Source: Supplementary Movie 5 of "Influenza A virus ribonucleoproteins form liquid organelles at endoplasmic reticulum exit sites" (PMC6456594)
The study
The authors image human cells infected with influenza A virus. They examine the cytosolic spots, called viral inclusions, where viral ribonucleoproteins (vRNPs: viral RNA with nucleoprotein and the polymerase PB1, PB2 and PA) gather, and test their physical properties and what they depend on.

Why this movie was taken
It belongs to a set testing the role of the cytoskeleton; companion movies show DMSO and latrunculin A (an actin drug). An A549 cell (human lung epithelial line) was infected with PR8 virus encoding PA-GFP, a fluorescent polymerase subunit used to follow vRNPs. Nocodazole (10 µg/mL), which depolymerises microtubules, was added 4 h after infection, and a live cell was filmed at 16 h. Single greyscale panel; bright signal is taken to be PA-GFP. One frame every 2 s for 5 min; the printed clock runs from 00:00 to 05:00 (min:s). Scale bar 10 µm.

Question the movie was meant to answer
With microtubules depolymerised, where are the PA-GFP-labelled inclusions, and how do they behave over several minutes in position, shape and contact with one another?

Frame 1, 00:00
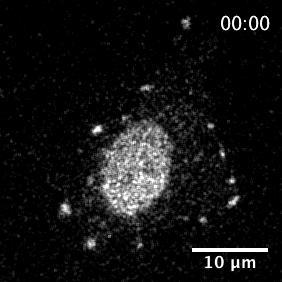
The cell is twelve hours into microtubule loss, and its viral polymerase sits in two places: a nucleus filled with PA-GFP and a few separate cytosolic inclusions. Influenza copies its genome in the nucleus, where PA joins PB1, PB2 and nucleoprotein on each RNA segment. From other work, the vRNPs leave through the CRM1 export pathway, associate with Rab11 membranes and collect in inclusions, where the eight segments are thought to meet before budding at the plasma membrane. Microtubules normally help carry and disperse Rab11-linked cargo, so removing them asks whether inclusions still form, and whether they can still move, meet, fuse or divide.

They do exist here. About ten inclusions, the larger ones a micrometre or more across, stand well apart. Nearly all lie along the margin of the faint cytosolic PA-GFP, which probably marks the cell edge: several follow an arc on one flank, others sit at corners of the cell on the opposite flank and beyond the nucleus. In other nocodazole-treated cells, inclusions also became large and gathered near the plasma membrane (PMC10695400). Some are compact and others elongated, which might reflect deformation, confinement or two touching bodies. The nuclear signal is probably a mix of PA-GFP imported for assembly, polymerase at work and vRNPs awaiting export; its fine graininess is largely noise. One frame cannot show motion, so whether these inclusions are anchored, drifting or liquid-like remains open.

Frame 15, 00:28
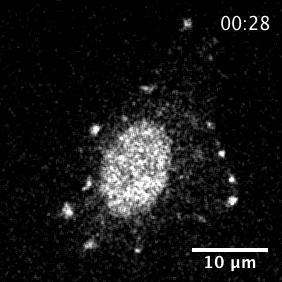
The inclusions are jostling in place rather than travelling. Over 28 s most large ones keep their positions relative to the nucleus and their neighbours, shifting by only a few tenths of a micrometre. The largest on the flank opposite the arc moves most, by about 0.5 µm toward the large one below it, so that pair closes from about 5.8 to 5.2 µm. A small one below the nucleus ends about 0.7 µm farther out. In other work vRNPs moved along microtubules at about 1.5 µm/s on average (PMC3120830), fast enough to cross much of the cell in this time. The confined motion fits loss of those tracks, with large bodies probably held by crowded cytoplasm, membranes or actin, though this cell alone cannot show what normal movement would be.

Their outlines are less fixed. The elongated inclusion on the outer arc becomes more compact, with some back-and-forth, which could reflect a deformable body relaxing, rotation, or two unresolved bodies coming together. The small one beside the nucleus fades and returns, so its final brightness may only reflect movement through the focal plane. No clear fusion or fission between separate inclusions occurs.

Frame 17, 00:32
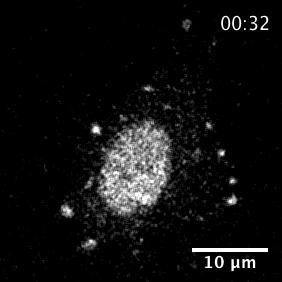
The inclusions remain confined over these 4 s. The larger ones stay within a few tenths of a micrometre of their places, including the two lowest on the outer arc, which remain about 2.5 to 3 µm apart without touching. This is too short to distinguish tethering from slow diffusion in crowded cytoplasm.

The smaller bodies are less stable. The one below the nucleus changes from a compact spot to a faint streak, then to weak, scattered signal. Its outward shift was already present through the preceding seconds, so that move was probably real. The streaking may mean that it is leaving focus, deforming or breaking up; at this brightness these few frames alone cannot make it fission. The thin inclusion beside the nucleus stays elongated but dims, while the one above the nucleus becomes briefly more compact, then lengthens slightly, perhaps by rotating or deforming.

The cytosolic haze fades along with background outside the cell, so this is not evidence that dispersed PA-GFP has joined inclusions. Nuclear PA-GFP shows no clear redistribution.

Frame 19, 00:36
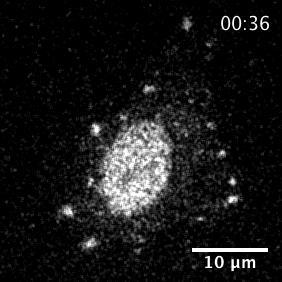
The inclusions are still caged: over these 4 s every large one stays within about 0.3 µm of its place, and the two lowest on the outer arc narrow slightly, from about 2.6 to 2.4 µm, without contact. Their outlines fluctuate more than their positions. The lowest arc inclusion stretches sideways again, with a dim extension toward the cell interior, so its earlier compaction was reversible. A soft body jostled by its surroundings could do this, but so could rotation of an irregular one.

The small inclusion below the nucleus now looks divided. Over these seconds its signal lies mainly in two faint bodies about 1.5 µm apart, one on either side of its starting place, and together about as bright as the single spot was. That is what a small droplet splitting would leave, though a second body coming into focus is also possible and each one flickers near the detection limit. Another small body, inward from the lower arc, stays put while becoming clearer, so confinement may extend to some small inclusions.

Nuclear and cytosolic PA-GFP brighten together with background outside the cell, which argues against a burst of vRNP export or inclusion dissolution.

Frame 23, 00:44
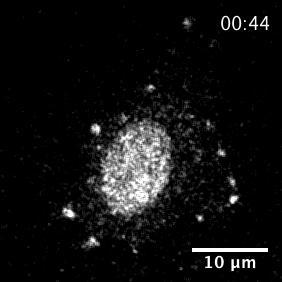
The inclusions remain caged, and the pair lowest on the outer arc now gives a hint of how. Their separation widens from about 2.4 to 2.7 µm by 00:40, then returns to roughly 2.3 to 2.4 µm without contact. That small excursion and return is more like jostling around fixed positions than two droplets closing in to fuse, though it is only slightly above the positional error. The other large inclusions end within about 0.4 µm of where they began.

Shapes change again. The lowest arc inclusion keeps its stretched form for several seconds, then looks rounder at 00:44, while the inclusion above the nucleus also becomes compact. Soft bodies relaxing would look like this, but so would irregular ones turning or tilting.

The small body inward from the arc weakens, then reappears compact in the same place, so it was probably briefly out of focus rather than dissolved. A faint spot beside the nucleus appears only at the end, too briefly to call a new inclusion.

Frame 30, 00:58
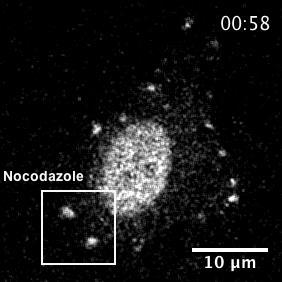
The inclusions remain confined for another 14 s, though two pairs are now closer than at the start. The two now boxed by the authors, on the flank opposite the arc, are about 4.7 µm apart, roughly 1 µm less than at 00:00, and the lowest arc pair settles at about 2.1 to 2.2 µm. Neither has made contact. If they are droplets able to fuse, as the study is testing, the limiting step here is probably meeting: without microtubules, little brings them together.

The lower boxed inclusion gives the clearest shape change among the large ones. It starts irregular with a sideways extension, loses most of it by about 00:52, shows it again at 00:56 and is fairly compact at 00:58. A soft body being jostled would suit this, but a small neighbour moving through focus or a turn of the inclusion could look the same.

Below the nucleus the two small bodies persist about 1.3 µm apart, and a third faint one lies beside them toward the nucleus. They keep this arrangement for many frames, so noise is an unlikely explanation; splitting of the original small inclusion accounts for at least the two outer ones. The body inward from the arc weakens, returns and becomes diffuse in place. Nuclear PA-GFP shows no clear redistribution.

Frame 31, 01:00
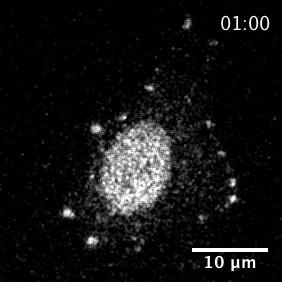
The inclusions hold their places over these 2 s. The pair the authors had boxed stays about 5 µm apart and the lowest arc pair about 2.1 µm apart, with no contact, so nothing here weakens the caged picture.

Shape again varies more than position. The inclusion just outside the upper flank of the nucleus goes from an irregular, slanted form to a rounder one, and the upper boxed inclusion looks tighter and brighter, with a small shoulder still on the side facing its neighbour. Soft bodies could relax this fast, but one frame is within the usual flicker, and tilt or focus would serve as well.

The specks below the nucleus keep nearly the same three-part arrangement as at 00:58. That makes pure noise less likely and suggests a few small vRNP clusters, or one patchy body, held together locally. Whether they came from a single inclusion remains unresolved.

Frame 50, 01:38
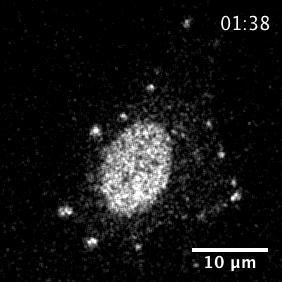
The inclusions stay caged for another 38 s, now more than a minute and a half in all. Most end within about 0.3 µm of where they were. The upper inclusion of the once-boxed pair and the lowest on the arc shift by nearly 0.5 µm, but slow, confined jostling could do that. The arc pair ends about 1.9 µm apart, its closest so far, still without contact and only slightly beyond its usual wander.

The upper inclusion of the once-boxed pair changes shape most: it becomes diffuse, stretches sideways, tightens, then ends as two lobes about 0.9 µm apart. It could be a soft body necking, or two vRNP clusters lying together that are sometimes resolved. Only lasting separation would make this fission.

Below the nucleus, the two small bodies that had lain about 1.3 µm apart for half a minute come together. They are about 1.1 µm apart by 01:08, form one elongated body through the next 10 s, and are a single round spot from about 01:20, with their combined brightness roughly kept. The third speck remains separate. This is the movie's best candidate so far for fusion and rounding, at very short range, although two bodies sliding over each other in projection cannot be excluded. Nuclear PA-GFP shows no clear redistribution.

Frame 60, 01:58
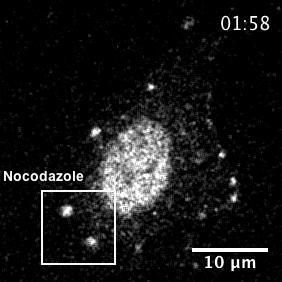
The two-lobed inclusion of the boxed pair did not divide: its lobes read as one compact body by 01:42. It then lengthens in a different direction around 01:48 and is rounded again by 01:52 to 01:54. Lobes that rejoin within 4 s argue against fission. A soft body that is deformed and relaxes would behave this way, but two closely held vRNP clusters turning or tilting through focus could too. Its lower neighbour again gains and loses a side extension, a recurring fluctuation that leads nowhere.

The caging persists. The boxed inclusions stay about 5 µm apart, and the lowest arc pair reopens from 1.9 to about 2.2 µm, so its closest approach was an excursion rather than the start of a merger. At the top of the arc, the small uppermost inclusion is drawn out along the edge instead of compact.

The rejoined small inclusion below the nucleus stays single and in place, while one beside the upper nucleus nearly disappears only at the end, too briefly to call dissolution. Nuclear PA-GFP shows no clear redistribution.

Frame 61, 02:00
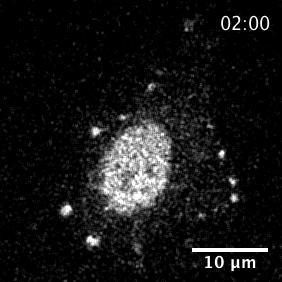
The inclusions remain caged over these 2 s: the once-boxed pair is still about 5 µm apart and the lowest arc pair about 2.2 µm, with no contact in either.

The small inclusion beside the upper nucleus, nearly lost at 01:58, is back as a distinct spot in the same place. That fits a body slipping through focus or hovering near the detection limit, and argues against dissolution. Above the nucleus, a compact inclusion dims and lengthens without leaving its position, probably for similar reasons or because it tilts.

The lower inclusion of the once-boxed pair broadens again, with a bright main body, a side lobe and a shallow notch between them, while its upper neighbour stays rounded. This repeats its earlier side extensions. A soft body deforming or two vRNP clusters held together could both look this way, and a single frame cannot make it fission. Nuclear PA-GFP shows no redistribution beyond changing grain.

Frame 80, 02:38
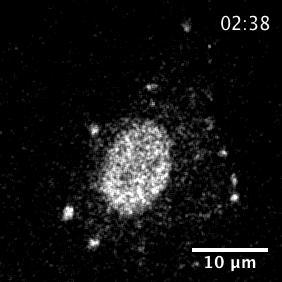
The inclusions remain caged for another 38 s, now more than two and a half minutes in all. The large ones end within about 0.4 µm of where they began, and the boxed pair is still about 5 µm apart. Without microtubule tracks, their surroundings let them wobble but not visibly travel. The outermost inclusion shifts slightly, lying some 0.3 to 0.5 µm closer to the cell body than in the first minute and a half.

The lowest arc pair gives the closest look at a possible contact. The upper member stretches toward its neighbour from about 02:26 and is long and dim at 02:38, yet their centres stay about 2.3 µm apart and a gap remains. It could be a soft body pulled along the cell edge, two small vRNP clusters lined up, or a tilted body partly out of focus; it is not fusion. The small uppermost inclusion on the arc now often shows two spots about 0.9 µm apart.

The upper boxed inclusion lengthens at 02:20, becomes more compact by 02:32 and lengthens again, so its deformation is also reversible. The small inclusion beside the upper nucleus recurs until 02:26, then is missing at 02:32 and 02:38. Its earlier return makes loss of focus likelier than dissolution. A second faint body appears about 2 µm outward of the one below the nucleus. Nuclear PA-GFP shows no clear redistribution.

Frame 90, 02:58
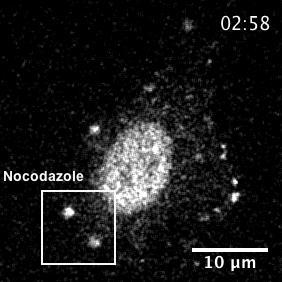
The inclusions remain caged for another 20 s, and the possible contact on the outer arc came to nothing. The upper member of the lowest arc pair, stretched toward its neighbour at 02:38, is compact by 02:44, dim and drawn out again at 02:52, and compact at 02:58. At 02:42 and 02:52 faint signal spans the gap to its neighbour, the nearest the pair has come to touching, but each time it is gone in the next frame. The pair ends about 2 µm apart, so this is at most a momentary touch and not a merger.

The next inclusion up the arc is the one to watch. It is a single compact body at 02:44 and 02:48, loosens by 02:52 to 02:54, and at 02:58 shows two spots about 1.3 µm apart. This could be a soft body dividing, but a second small vRNP cluster coming into focus would look the same; a faint companion was glimpsed there in the first minute. Only lasting separation would favour fission.

The uppermost arc inclusion brightens at the end of its stretched form that faces away from the others, so its centre moves about 0.7 µm that way. The upper boxed inclusion goes from elongated to rounder, still about 5 µm from its neighbour. Nuclear PA-GFP shows no clear redistribution.

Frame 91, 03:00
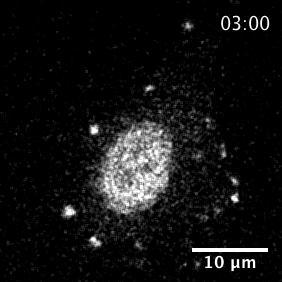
The inclusions stay caged over these 2 s, and the possible division on the outer arc is neither completed nor undone. The inclusion that showed two spots about 1.3 µm apart at 02:58 is now a thin streak, brighter toward its lower end, with dim signal bridging the two ends. The spots have not moved farther apart, so this is not a clean fission, but the upper end is still there and the body has not gone back to its compact form. It is probably a soft body stretched along the cell edge, or small vRNP clusters held in line and unevenly in focus.

The lower inclusion of the once-boxed pair goes from a dim, diffuse patch to a sharper two-lobed body, its lobes about 0.8 µm apart and still joined. This repeats its earlier side lobes, and the sharpening suggests that focus or tilt contributes. Its neighbour remains compact about 5 µm away. The lowest arc pair reopens from about 2 to 2.3 µm without contact, within its usual wander. Nuclear PA-GFP shows no clear redistribution.

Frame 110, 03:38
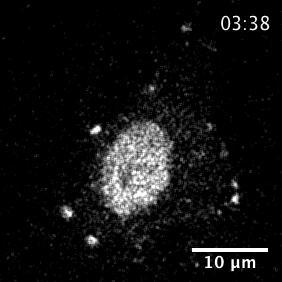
The inclusions remain caged, and the small uppermost one on the arc shows a reversible stretch. It starts this interval drawn out, brightest at the end facing away from the others. Between about 03:10 and 03:14 it gathers into one compact, brighter spot some 0.6 µm back along the arc, where it sat in the first minutes. Its total signal is roughly kept, so a soft body rounding up, or two small vRNP clusters joining, fits better than transport. The large inclusions end within about 0.5 µm of where they were.

The next inclusion along the arc goes the other way. Its two spots, about 1.1 to 1.5 µm apart, keep recurring for the whole interval, sometimes blurred together. The lower one has about half the brightness of the earlier single body while the upper one has gained. That would suit a partial division, but some signal is lost, the spacing does not grow and the two may remain connected, so two neighbouring vRNP clusters changing focus are also possible. The lowest pair narrows to about 1.9 µm without merging, and the lower once-boxed inclusion is compact again, so its lobes did not separate.

Within the nucleus, a small PA-GFP-poor patch stands out in one place, perhaps a nucleolus.

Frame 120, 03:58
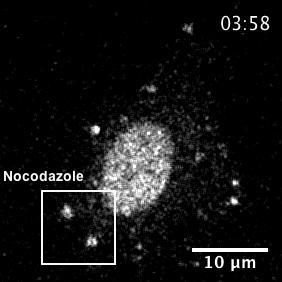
The inclusions stay caged for another 20 s, and the outer arc again shows an approach that does not become fusion. The lowest pair stays unusually close, about 1.7 to 1.9 µm, until about 03:52, then reopens to about 2.4 µm by 03:58, with both members compact at the end. Holding so close for some 15 s without merging suggests that something keeps them apart, or that they lie at different depths. The small uppermost inclusion on the arc, compact since its return, becomes faint at the end.

The next inclusion up from the pair gathers mostly into one bright spot from 03:46 to 03:50, with a short tail where its upper partner had been. It shows two spots again at 03:56 and is faint and drawn out at 03:58. So the two parts can recombine for a few seconds and reopen at the same spacing, as a connected soft body might, though turning or focus could do it too.

The pair now boxed again stays about 5 µm apart while its members change shape independently: the upper one spreads and dims at 03:52, then sharpens within 2 s, whereas the lower one goes from compact to lumpy. Local jostling probably drives this, though tilt remains possible. The inclusion just outside the upper flank of the nucleus is lengthened and slanted until about 03:50, then compact from 03:54, as a relaxing soft body might be.

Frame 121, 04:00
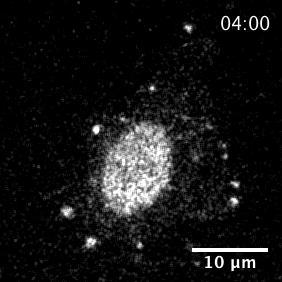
The inclusions stay caged over these 2 s: the boxed pair remains about 5 µm apart, and the lowest arc pair narrows only from about 2.4 to 2.2 µm, without contact.

The next inclusion up the arc, faint and drawn out at 03:58, again shows two small spots about 1.4 µm apart. That spacing matches the earlier pairs, so this two-part form has now recurred for about a minute. Two neighbouring vRNP clusters would do this, as would one elongated body with bright ends or an arrested division; the constant spacing argues against a fission that is still progressing.

Several well-separated inclusions become more compact together: the upper boxed one, the one above the nucleus, the small one below it and the outermost one. Independent soft bodies need not relax in step, so a slight focus change probably contributes and this is weak evidence for liquid-like rounding. Nuclear PA-GFP shows no clear redistribution.

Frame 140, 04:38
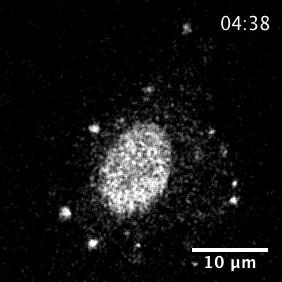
The large inclusions stay caged for another 38 s, but the small uppermost one on the arc is creeping. It moves about 0.5 µm along the arc toward the others, in a slow drift rather than a jump, at roughly 0.01 µm/s, perhaps with shifting cortex or membrane. That is some hundredfold slower than motor transport. The outermost inclusion has also ended up about 0.7 µm nearer the cell body than in the first minute. Both moves are inward along the cell margin, so a slight shift of the cell edge may carry them.

No large inclusions merge. The lowest arc pair stays about 2.0 to 2.2 µm apart, and the boxed pair ends slightly wider, at about 5.3 µm. The inclusion above the lowest arc pair keeps its two-part form, its ends now nearly equal in brightness. The lower boxed inclusion flattens sideways by 04:20, then rounds up, as a soft body might.

By 04:38 the outermost inclusion and the one above the nucleus have dimmed and spread, while the boxed pair stays bright, so one uniform focus change cannot explain every fluctuation. The small inclusions below the nucleus and inward from the arc reappear in place, which favours loss of focus over dissolution. The faint body outward of the one below the nucleus is now about 1.5 µm from it, down from about 2.

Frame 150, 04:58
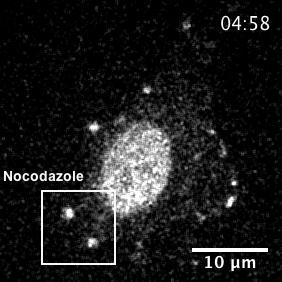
The inclusions stay caged almost to the end of the five minutes. The boxed pair narrows from about 5.4 to 4.9 µm, mainly because its upper member shifts nearly 0.5 µm toward the nucleus, but this is still within its earlier wander. The lowest arc pair ends about 2.5 µm apart, again without contact. The small inclusion that was creeping along the arc barely advances further, so its drift is slowing or intermittent.

Shape remains the livelier variable. The lowest arc inclusion slants by 04:44, is more compact at 04:52, then stretches along the arc to about 1.5 µm, perhaps a soft body pressed along the cell edge or two vRNP clusters in line. The lower boxed inclusion flattens, dims at 04:52 and is compact again by 04:58.

Without microtubules, this cell's inclusions persist and fluctuate but rarely move far. I saw no fusion or fission among the large ones. The exceptions are small bodies: the one below the nucleus that seemed to split and rejoin in the first 80 s, and the arc inclusion that has stayed in two parts since about 02:52. That fits soft bodies that can still exchange material at short range but are kept from meeting, though it does not establish liquid behaviour.

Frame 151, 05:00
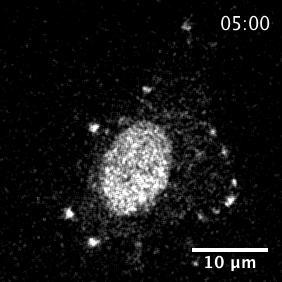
The inclusions finish as they have behaved throughout, held in place while their outlines flicker. Over these last 2 s the once-boxed pair stays about 4.9 µm apart and the lowest arc pair about 2.5 µm, without contact. The upper once-boxed inclusion becomes more angular and its neighbour gains a small side extension, while the inclusion above the nucleus broadens sideways; changes this brief could be soft bodies being jostled, tilt, focus or noise.

On the arc, the inclusion above the lowest pair goes from a streak nearly 2 µm long to one small spot near the streak's lower end. It has dropped to one spot for a frame or two before, so whether it is one body or two vRNP clusters stays unresolved. A faint spot sharpens between the lowest arc inclusion and the small body inward from it. Small spots have come and go along this stretch of the cell edge since the first minute, so it is probably one of them returning to focus, not newly formed or shed.

Nuclear PA-GFP shows no clear redistribution. How far microtubule loss causes this confinement can only be judged against the DMSO movie.

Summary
Influenza copies its genome in the nucleus. From other work, the exported vRNPs associate with Rab11 membranes and gather in cytosolic inclusions, with microtubules helping to move them. In this cell, twelve hours into nocodazole, the nucleus stays filled with PA-GFP and about ten scattered inclusions persist from 00:00 to 05:00, nearly all along the cell margin. They jostle but barely travel. The larger ones end roughly 0.2 to 0.8 µm from where they began, and their typical displacement hardly grows between 30 s and 150 s (about 0.2 to 0.3 µm), which is what caging predicts. The boxed pair closes from about 5.8 to 4.7 µm in the first minute, then stays near 5 µm. The lowest arc pair narrows from about 2.8 to 2.1 µm in that minute, then wanders between about 1.7 and 2.5 µm without merging.

Shapes change within seconds and reverse: two lobes at 01:38 read as one body by 01:42, and a stretch toward a neighbour at 02:38 is gone by 02:44. The uppermost arc inclusion stretches one way around 02:46 to 03:10, gathers back to its place by 03:14, then creeps the other way to end about 0.8 µm from its start.

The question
The movie answers much of it. With microtubules depolymerised, inclusions lie well apart along the cell margin and stay confined, with no long-range transport. Contact is rare: no large inclusions fused or divided, and the lowest arc pair came close (02:42, 02:52, 03:42) but reopened. Small bodies are the exception. The one below the nucleus appears to split by about 00:36 and rejoin between 01:00 and 01:20 with its brightness roughly kept, and an arc inclusion stays mostly in two parts from 02:52. Both are dim and seen in one plane, so I call them candidates. Reversible lengthening and lobing would suit soft bodies, but tilt, focus and unresolved clusters also fit, so liquid behaviour is not established.

The companion movies support a role for microtubules. In the DMSO cell the brightest inclusions typically lie about 0.7 µm away after a minute, against 0.3 µm here, their pattern rearranges within about two minutes, and chains of them join (01:58 to 03:58). The latrunculin cell also moves about 0.7 µm. This is one cell per condition, but nocodazole reduced inclusion displacement in another study too (PMC10695400).

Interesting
Small and large inclusions seem similarly confined. The faint bodies below the nucleus and inward from the arc keep returning near their old places, although freely diffusing small bodies should wander farther. This could mean tethering to membranes; in other work inclusions slide, fuse and divide on the ER (PMC10695400). Actin is a less likely main cage in untreated cells, since inclusions are mobile after latrunculin, but no movie combines both drugs. Confidence is moderate to low; size-sorted 3D tracking with both drugs and a Rab11 and ER label would test it.

The marginal position is not peculiar to nocodazole, because inclusions also line the edge of the DMSO cell. They may be docked at the cortex or plasma membrane, perhaps near budding sites, or simply squeezed into a thin margin. I am fairly sure of the position but unsure of its cause; membrane and actin labels with z-stacks would distinguish these.

Two PA-GFP-poor patches, about a quarter dimmer than their surroundings, hold their places in the nucleus throughout. They are probably nucleoli or other regions with little polymerase, and similar dark holes occur in the DMSO and latrunculin cells. Confidence that the patches are real is high; their identity needs a nucleolar marker such as fibrillarin.

